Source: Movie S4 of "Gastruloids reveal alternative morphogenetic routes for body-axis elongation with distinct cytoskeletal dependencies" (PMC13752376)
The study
The authors culture gastruloids, aggregates of mouse embryonic stem cells used as a model of posterior body-axis elongation, either free-floating or on dishes coated with extracellular matrix proteins, and test how substrate and cytoskeletal inhibitors affect their shape and movement.

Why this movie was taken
It is part of the test of CK666, an inhibitor of the Arp2/3 complex, an actin nucleator needed for lamellipodia. Three panels each show a gastruloid on laminin, filmed from day 4 to day 5; labels read, left to right, Control, CK666 10 µM and CK666 50 µM (the caption says 25 and 50 µM; the methods list 10 and 50 µM). CK666 was added at day 4 (96 h). Red is the T/Bra (Brachyury) mCherry reporter of the SBN line; grey is probably phase contrast. The printed clock runs from 71 to 1128 min over 16 frames, about 70 min apart if evenly spaced. Scale bar 500 µm (the clock is printed above it).

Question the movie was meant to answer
Does CK666 change the shape of gastruloids on laminin, or the movement of their T/Bra-positive regions, and if so how?

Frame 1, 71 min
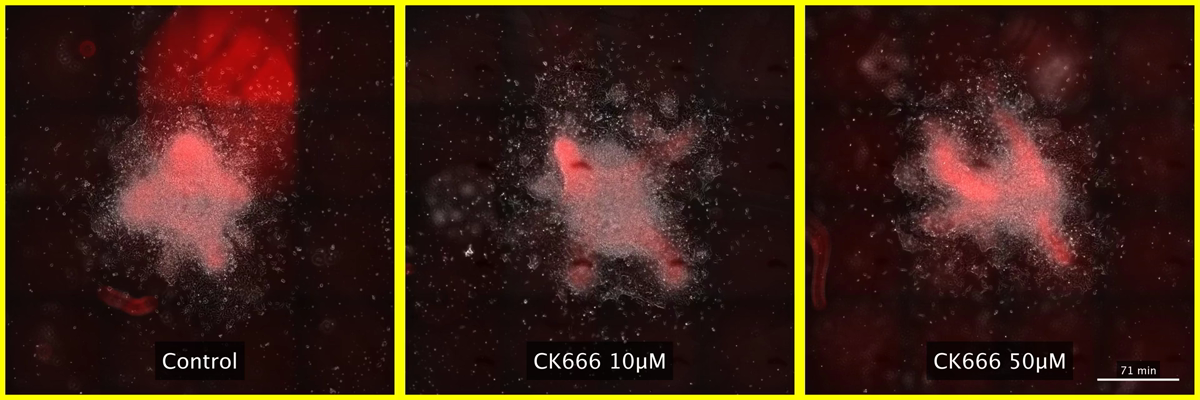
Each gastruloid is an aggregate of mouse embryonic stem cells forming posterior-like tissue. The mCherry reporter marks cells that express, or recently expressed, T/Bra, a transcription factor of primitive streak, nascent mesoderm and tailbud. Free-floating gastruloids usually gather these cells at one pole and elongate there [PMC5702072]. Laminin gives integrins a surface to grip, so cells can spread outward and the tissue can pull on its substrate. CK666 tests whether this needs Arp2/3, which builds the branched actin that pushes lamellipodia forward; formin-built filaments and myosin contractility are not its direct targets.

All three gastruloids have already broken radial symmetry, with a dense core, lobes, and a surrounding fringe of flattened and scattered cells, some perhaps debris. T/Bra is concentrated in several lobes rather than one pole: a broad upper lobe, a lobe on each side and a small lower one in the control, four corner projections of unequal brightness at 10 µM, and curved, branching arms at 50 µM. If the clock starts near drug addition, most of this shape probably predates CK666, so these differences are the baseline and not yet a drug effect. The bright sheet beyond the control is probably background fluorescence, not T/Bra tissue. What matters next is whether the T/Bra tips advance, stall or retract.

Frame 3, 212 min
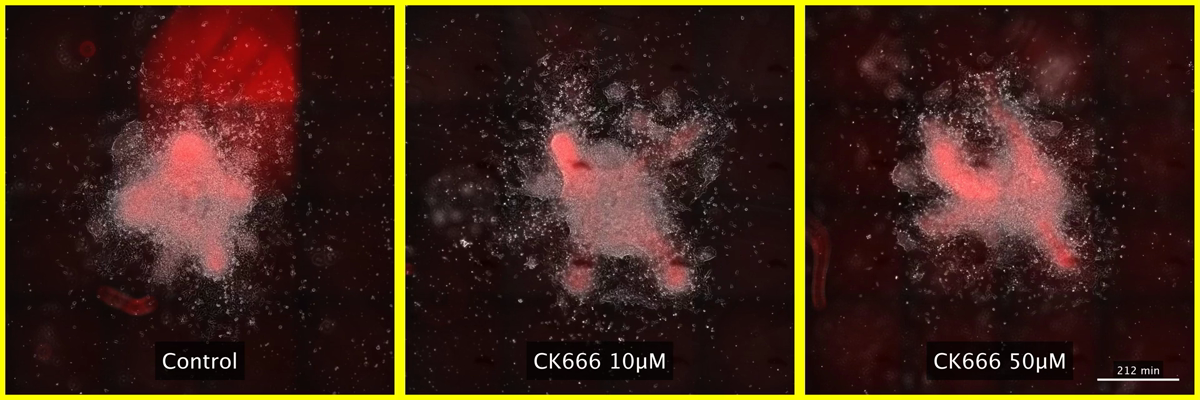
The 10 µM gastruloid is extending all four T/Bra projections at once: the brightest tip and both lower tips move outward by about 20-35 µm and the dim upper finger by about 50 µm, roughly one to two cell diameters per hour. At 50 µM the longest tip also gains about 30 µm while the curved lobe nearly holds. The control's lower T/Bra lobe moves about 15-20 µm and its other lobes 10 µm or less. T/Bra tissue therefore keeps advancing under CK666, at least as fast as in this control, but single gastruloids with different starting shapes cannot show a dose effect. The small dark marks crossing the 10 µM projections recur at the same spot in every tile of the stitched image, so they are optical and not gaps in T/Bra expression.

Flattened, T/Bra-poor cells around the gastruloids are active too. Thin sheets become wider or denser beside the control's upper lobe and along the 10 µM flank, and flat patches also become clearer at the 50 µM margin. Peripheral spreading has not stopped under CK666, perhaps because Arp2/3 inhibition is partial or because other protrusions compensate; fibroblasts lacking Arp3 still spread, using filopodia [PMC7882613]. The compact T/Bra tips may instead advance through cell rearrangement or pushing from the tissue behind, which this movie cannot separate from traction on laminin.

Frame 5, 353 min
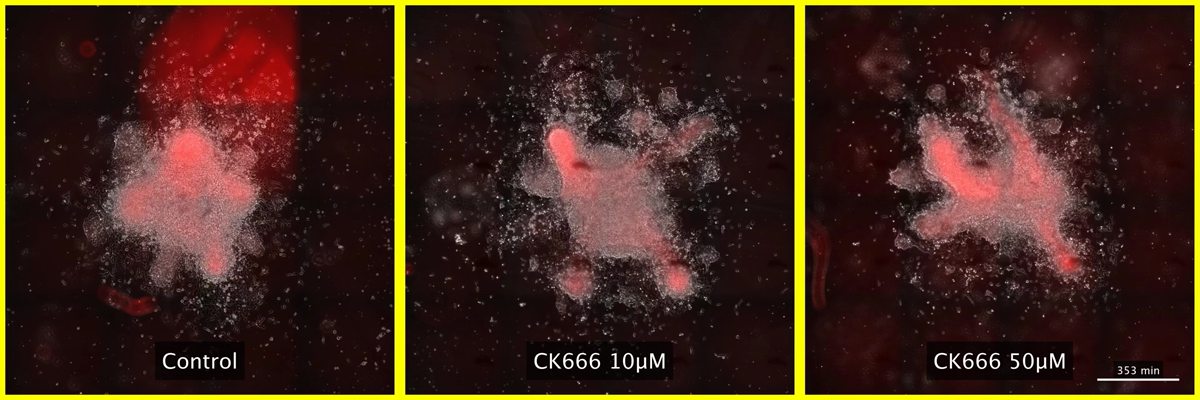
The 10 µM gastruloid lengthens at all of its T/Bra poles. The brightest tip and both lower tips each advance another 25-35 µm, and the dimmer upper arm gains somewhat more as it stretches into a longer, more continuous finger. The dense core hardly changes outline, its lower edge moving only about 10 µm, so tissue is probably narrowing and lengthening locally within the arms. Cell rearrangement or growth could do this; the movie cannot resolve which.

The 50 µM gastruloid extends too. Its longest tip and the curved lobe move about 25 µm, T/Bra reaches farther along the thin upper arm, and the lower arm on the side of the curved lobe becomes rounder, better defined and slightly brighter for T/Bra. The control's T/Bra lobes move only about 10-15 µm, while its flat, T/Bra-poor lobes become denser and more distinct. Flat patches at both doses keep changing shape, so adhesion and protrusion continue.

So far, CK666 has neither halted T/Bra movement nor collapsed the arms. With one gastruloid per dose and different starting shapes, the faster extension in the treated gastruloids cannot yet be credited to the drug.

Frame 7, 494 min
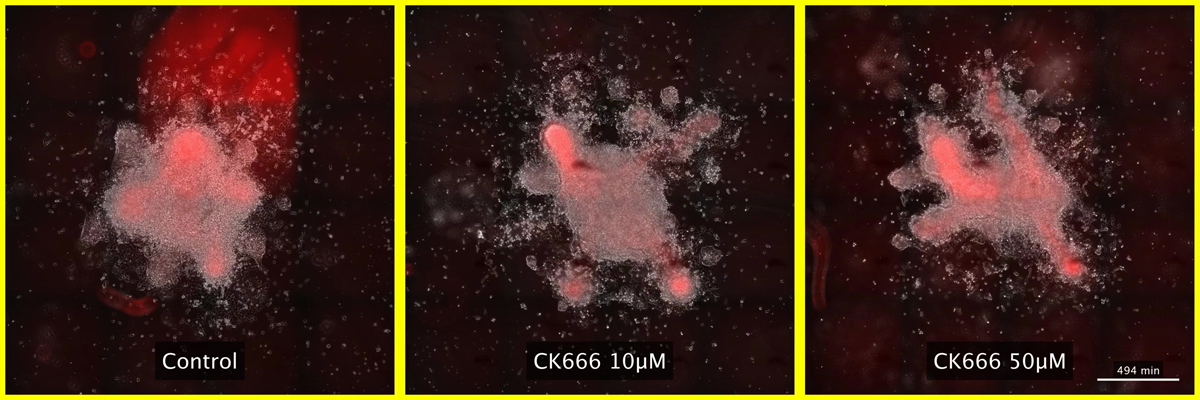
The treated gastruloids keep lengthening along several T/Bra axes at once, while the control's lobes advance more slowly. At 10 µM the brightest and both lower tips move outward by another 25-35 µm in 141 min and the upper finger by about 50-60 µm. The core's lower edge shifts only about 15 µm, so most of the extension still seems to lie within the arms. At 50 µM the longest tip gains about 30 µm, the rounded lower arm about 25 µm and the upper arm some 20 µm. The control's lower and side lobes move about 10-20 µm.

T/Bra stays concentrated near the tips, which suggests these cells move as coherent groups. At the two lower 10 µM tips, however, a widening collar of T/Bra-poor cells surrounds the T/Bra disc, so the outermost cells there are not the T/Bra cells. Continued advance argues against a strict need for full Arp2/3 activity, though how completely CK666 blocks it is unknown.

Peripheral T/Bra-poor patches are changing from thin, spread sheets into denser, more compact clusters in all three gastruloids. Because the control does this too, the rounding cannot be taken as a sign of Arp2/3 loss.

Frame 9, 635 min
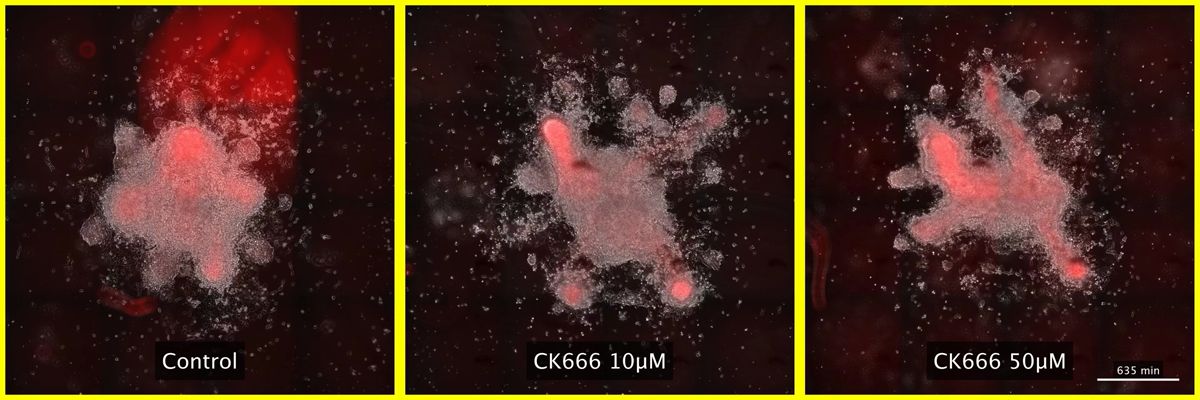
The treated gastruloids keep extending on several fronts without slowing clearly. All four 10 µM tips move outward again, by about 25-60 µm in 141 min, while the core changes little. The upper finger is the fastest: its T/Bra signal now sits in a rounder cap at the end of a dimmer shaft. Cells behind the cap may be losing T/Bra as they mature, as in a tailbud, or T/Bra cells may be moving into the tip; thinning of the shaft could also lower the signal.

At 50 µM, T/Bra reaches farther along the upper arm, and the longest tip gains about 30 µm. The curved lobe moves about 25 µm and the rounded lower arm about 15 µm. Extension is therefore uneven between arms and not clearly dose-graded.

The control's T/Bra lobes remain broad but are moving as well: the lower lobe and the side lobe opposite the bright sheet each gain about 20 µm, close to the slower treated tips, and the notch between its lower lobes becomes clearer. Its peripheral patches keep compacting, as those under CK666 do.

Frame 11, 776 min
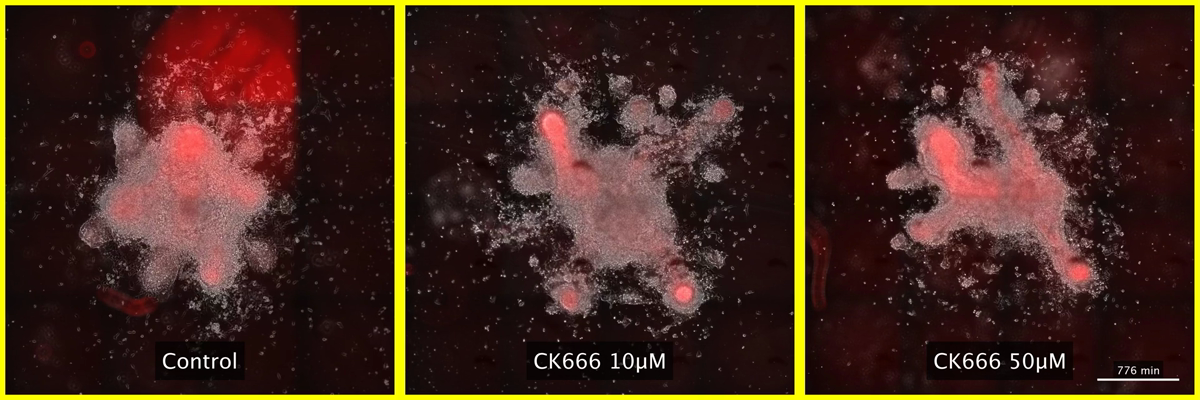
The 10 µM gastruloid keeps lengthening from all four T/Bra ends: the lower tips advance about 30-35 µm in 141 min, the brightest about 45-50 µm and the upper finger about 60 µm. The brightest arm also becomes somewhat slimmer and dimmer for T/Bra behind its rounded cap. Narrowing while lengthening fits cell rearrangement within the arm, as in convergent extension, for which time-lapse of free gastruloids gives evidence [PMC10866519], though stretching by an advancing tip would look similar. The core is no longer quite static, its lower edge having moved out by about 15-20 µm.

At 50 µM the longest tip and the curved lobe each gain about 25 µm and the rounded lower arm somewhat less. In the upper arm, T/Bra both becomes more concentrated toward the end and reaches about 30 µm farther. The control pushes outward at a similar pace: its lower and side T/Bra lobes each gain about 20-25 µm, and the T/Bra-poor lobe beside the lower one also extends. The clearer difference between conditions is slender arms against broad lobes, much of which was present at the start.

The centre of each core begins to darken in phase contrast while its T/Bra signal stays about the same. Thickening or dying tissue could do this, and it appears with and without CK666.

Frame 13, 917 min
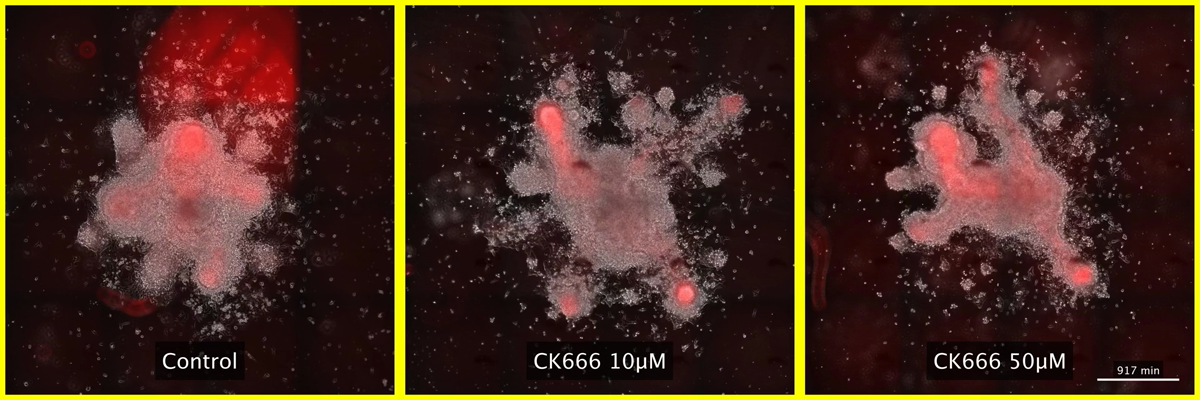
Extension under CK666 continues but is now more unequal between arms. At 10 µM, the upper finger advances about 65-75 µm in 141 min, the brightest tip about 50 µm and one lower tip about 35 µm, while the other lower tip slows to about 15 µm inside a collar of T/Bra-poor cells that still pushes outward. Because arms of one gastruloid share the same drug, the difference probably reflects local tissue state or adhesion. The core's lower edge also advances by some 25 µm, so growth is no longer confined to the arms.

At 50 µM the upper arm's T/Bra domain moves outward by about 40 µm and the longest tip by about 20 µm. The curved lobe gains little, but its T/Bra narrows into a rounded distal domain with a dimmer stalk and a wider T/Bra-poor rim. Cell sorting or proximal loss of T/Bra could produce this.

The control's upper and side T/Bra domains also become rounder without forming long arms, so T/Bra consolidation is not specific to CK666; the side lobe opposite the bright sheet gains nearly 30 µm. On the 10 µM flank, loose cells gather into a denser band with a weak T/Bra focus near its end, so a T/Bra-positive group is appearing away from the main arms. All three cores darken further at their centres.

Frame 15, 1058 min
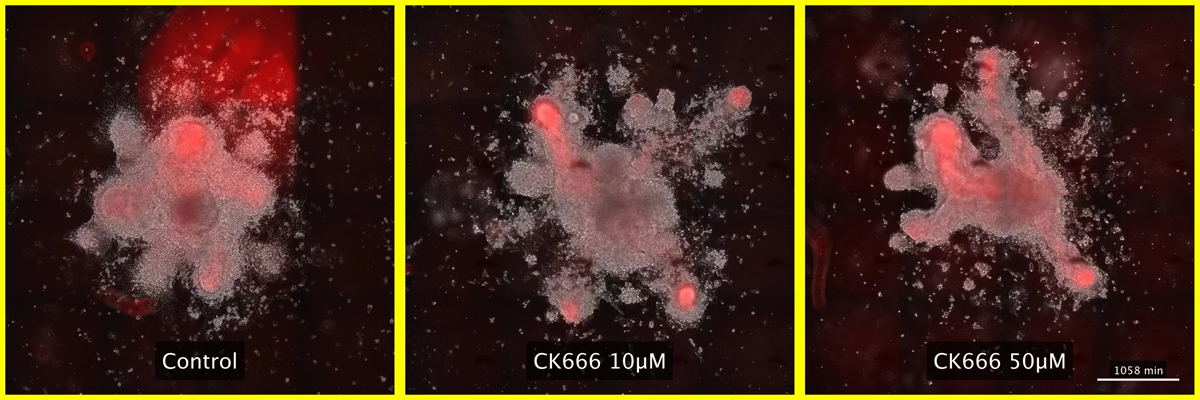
The 10 µM gastruloid still extends at all four T/Bra tips, but the upper finger is clearly ahead: it keeps its pace (about 55-60 µm in 141 min), and its T/Bra cells gather into a brighter, rounder cap. The other three tips gain about 20-30 µm each, so the brightest tip has slowed to roughly half its previous rate while the slow lower tip has picked up again. Such changes in pace within one gastruloid support local control of each arm rather than a uniform drug effect. The core's lower edge advances as far as those three tips, about 30 µm, and the small T/Bra focus on the flank becomes brighter.

Behind the upper cap, the shaft is a loose, granular band of T/Bra-poor cells. Such tissue would transmit a push from the core poorly, so this cap is probably advancing by its own traction or rearrangement, perhaps leaving cells behind.

At 50 µM the upper arm's T/Bra end advances about 35 µm and the longest tip 10-20 µm, while a T/Bra-poor side lobe becomes smoother and rounder. In the control, the side T/Bra lobe opposite the bright sheet pushes out by about 30 µm, as far as most treated tips, and stays broad while its reporter signal weakens, though uneven illumination may contribute. One peripheral patch there is drawn to a point, consistent with adhesion under tension.

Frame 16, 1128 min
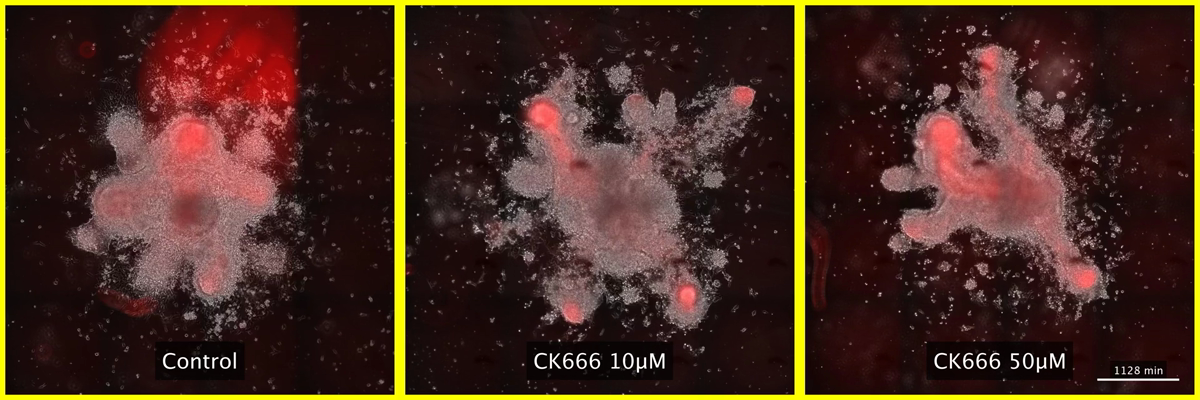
The brightest 10 µM arm is now reshaping its T/Bra cap more than it is lengthening. The cap rounds up and swings sideways by about 20-25 µm off the arm's axis, but gains only 5-10 µm along it in 70 min, and T/Bra fades in the strip behind. T/Bra cells crowding into the cap or losing the reporter behind it could both do this, perhaps helped by tissue tension rounding the end. The upper finger's cap still moves about 30 µm ahead of its loose, T/Bra-poor shaft, whereas both lower tips nearly hold and the core's lower edge bulges a little farther.

At 50 µM the upper arm's T/Bra end still advances about 25 µm; the other T/Bra domains move about 10-15 µm, and the T/Bra-poor side lobe extends slightly. The control keeps its broad lobes, the lower and side ones creeping out by about 15 µm.

By the end, neither dose has abolished T/Bra movement or arm extension. The treated gastruloids carry slender arms with T/Bra-rich ends, the control shorter, broader lobes. Less lateral spreading under Arp2/3 inhibition could favour that shape, but different starting shapes and single examples leave this unproven.

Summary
Gastruloids lay down posterior-like tissue in which T/Bra-expressing cells gather at outgrowths. On laminin, cells can also grip and spread. All three aggregates already have several T/Bra-rich lobes or arms at 71 min, rather than one posterior pole.

From 71 to 494 min, the 10 µM gastruloid pushes all four T/Bra tips outward while its core edge moves much less, so lengthening lies mostly within the arms; later the core bulges too, its lower edge advancing about 130 µm in all. By 635 to 917 min, T/Bra gathers into rounded caps with dimmer tissue behind, at both doses and more weakly in the control. By 1128 min the 10 µM upper finger has moved roughly 400 µm or more, its other tips about 200-270 µm. At 50 µM the upper arm gains roughly 250 µm, the longest tip about 200 µm and the other two about 130 µm. The control starts slowly, but its lower lobe and one side lobe gain about 150 µm, while its upper lobe moves only about 60 µm. T/Bra-poor peripheral sheets compact into denser clusters in all three. Rearrangement, proliferation, traction and pushing could all contribute, and this movie cannot separate them. In the study's Movies S5 and S6, marked divisions are spread along extending arms with and without CK666, so proliferation is present but not confined to the tip.

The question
Partly. T/Bra-positive regions keep moving outward at both doses (compare 71, 635 and 1128 min), so CK666 as applied did not stop this movement. That argues against a strict need for full Arp2/3 activity, although the degree of inhibition is not shown. Fibroblasts lacking Arp3 likewise still spread and migrate, with poorer direction [PMC7882613].

For shape, treated gastruloids end with slender arms with T/Bra-rich ends and the control with broad, short lobes. Several treated tips also travel farther, but the ranges overlap with the control and show no rising effect with dose. This is compatible with less lateral spreading under CK666. Other movies of the study give limited support: the untreated gastruloid in Movie S2 advances broad tongues, the 50 µM one in Movie S3 a narrow-stalked arm. Yet the untreated laminin gastruloid in Movie S1 also narrows its T/Bra into streaks and a round focus, within wide T/Bra-poor sheets, so narrow T/Bra domains do not need the drug. Much of the difference is present at 71 min, there is one gastruloid per condition, and no pre-drug frame is shown. The movie therefore cannot establish that CK666 promotes elongation or changes shape.

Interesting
First, arms of one gastruloid change pace independently: at 10 µM, the upper finger keeps advancing after 917 min while the brightest tip slows. Each tip may act as its own posterior organiser, or adhesion may differ locally. The unequal motion is clear, the cause is not. Isolating single arms, or patterning laminin under selected arms, would test this.

Second, the 10 µM upper cap advances ahead of a loose, T/Bra-poor shaft (917 to 1128 min). This suggests that a T/Bra group can pull itself forward, with moderate confidence, since connecting tissue may lie out of focus. Traction-force microscopy and laser cutting of the shaft would separate pulling from pushing.

Third, T/Bra becomes confined to rounded domains bordered by T/Bra-poor tissue, even in the control, and a weak new focus brightens in loose cells on the 10 µM flank after 776 min. Cells may be sorting, or switching T/Bra off in one place and on in another. The pattern is fairly certain, the cause is not. Single-cell tracking with a live T/Bra reporter would distinguish these.

Fourth, the centre of all three cores darkens in phase contrast from about 776 min with little matching loss of T/Bra signal, so it reports thickness or cell death rather than patterning, and it is not a CK666 effect. Optical sections and death markers would tell which.

